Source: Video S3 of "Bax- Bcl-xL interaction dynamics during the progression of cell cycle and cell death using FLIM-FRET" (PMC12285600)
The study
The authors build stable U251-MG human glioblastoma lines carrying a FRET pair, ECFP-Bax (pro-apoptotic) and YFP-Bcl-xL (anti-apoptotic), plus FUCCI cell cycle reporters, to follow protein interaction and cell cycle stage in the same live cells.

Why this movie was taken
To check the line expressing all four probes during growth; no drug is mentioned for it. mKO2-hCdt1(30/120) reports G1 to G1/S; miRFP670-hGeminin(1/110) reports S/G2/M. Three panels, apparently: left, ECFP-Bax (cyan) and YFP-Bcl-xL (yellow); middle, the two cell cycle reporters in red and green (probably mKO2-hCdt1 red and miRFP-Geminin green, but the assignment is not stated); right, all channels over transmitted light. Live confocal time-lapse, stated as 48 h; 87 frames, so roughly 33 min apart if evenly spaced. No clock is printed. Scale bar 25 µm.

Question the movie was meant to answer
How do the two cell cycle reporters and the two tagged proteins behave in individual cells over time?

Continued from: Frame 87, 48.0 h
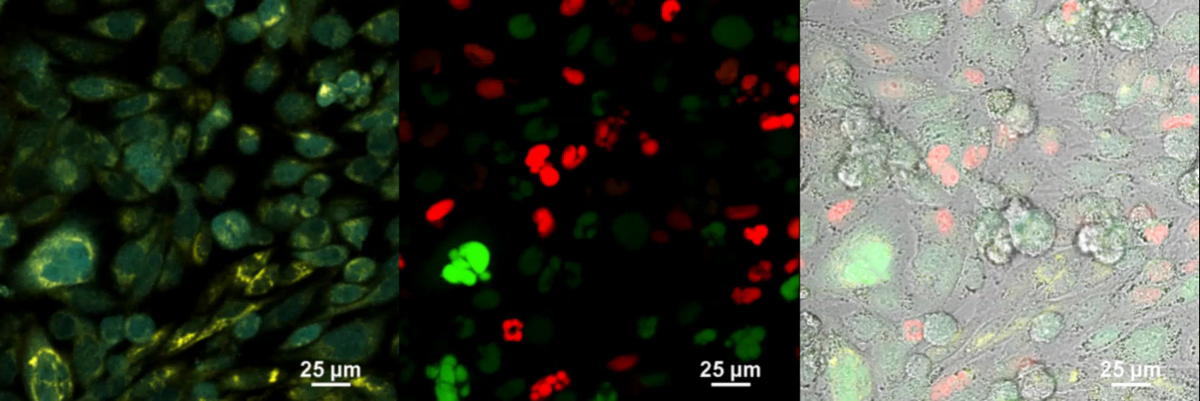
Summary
In these undrugged U251 cells, timed destruction drives the cycle reporters. APC/C-Cdh1 keeps geminin low in G1, then SCF-Skp2 removes the Cdt1 fragment in S phase [PMC10958192]. At 0.0 h labelled nuclear area is split evenly between the reporters, and many nuclei are already lobed. The field then moves partly in step: geminin reaches about three quarters of labelled area near 17 h, many cells round up, and Cdt1 dominates from about 38 h. Small nuclei pass from Cdt1 to geminin in 1-2 h during the first 5 h. Many mitoses look delayed or disordered. One four-lobed cell enters mitosis at 7.8 h, is drawn into linked lobes (10.6 h) and becomes a single multinucleate cell, Cdt1-positive by 12.3 h, mixed at 25.7 h, mostly geminin by 38.0 h and still geminin-positive at 48.0 h. A lower-left multinucleate cell follows the same order, and one mitosis yields three cells at 28.5 h. Bax stays mostly diffuse and Bcl-xL perinuclear or reticular, probably on mitochondria. One Bax-bright cell divides early; another condenses at 25.7 h and disappears by 34.0 h, probably dead.

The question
The movie answers this partly. If Cdt1 and geminin are assigned as assumed, the cycle reporters alternate in the expected order: brief mixed signal in small nuclei at 1-4 h, diffuse mitotic geminin at 7.8-10.6 h, and Cdt1 return after exit at 12.3 h. Multinucleate cells follow the same order more slowly. Few cells can be followed through a full normal cycle, because cells move and many divisions are abnormal. Bax and Bcl-xL expression varies widely between cells, and their distributions change mainly with rounding and shrinkage; I saw no consistent change between G1 and S/G2. Their binding, and Bax recruitment to mitochondria, remain unanswered without FRET lifetime and finer resolution.

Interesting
1. Failed mitosis does not stop progress toward replication. Cells with multiple or fragmented nuclei switch to geminin, possibly because mutant p53, known in U251 [PMC6406555], weakens the G1 block; p53-null mouse fibroblasts do the same after failed cytokinesis [PMC554097]. I am fairly confident about the nuclei, less about furrow regression. Nuclei are lobed at 0.0 h and also early in the companion movie of a line with Bax and one cycle reporter, so imaging stress or four-probe load alone is unlikely to explain the shapes. Membrane, H2B and tubulin markers would show how they form; parental cells and lower light would separate line, probe and imaging effects.

2. The multinucleate cell takes over 20 h for a handover that small nuclei make in 1-2 h, and its Cdt1 is still not fully cleared at 48.0 h. The lower-left ring is also slow, though it clears Cdt1 by about 35 h. Extra DNA, stronger reporter expression or weak SCF-Skp2 activity could explain it. Bleed-through from geminin is small, since the geminin-rich ring shows little Cdt1. PCNA imaging, EdU and γH2AX staining would show when replication really starts.

3. The two Bax-bright cells part ways. The first, with displayed Bax-to-Bcl-xL brightness about 1.6 times the field's typical value, divides, and a nucleus at its site reaches S phase by 25.7 h. The second, about six times typical in mitosis, respreads after a ragged exit and then dies. A high ratio might lower survival, but these are two cells and uncalibrated intensities. FLIM-FRET with caspase and membrane-potential reporters, across many cells ranked by ratio, would test it.

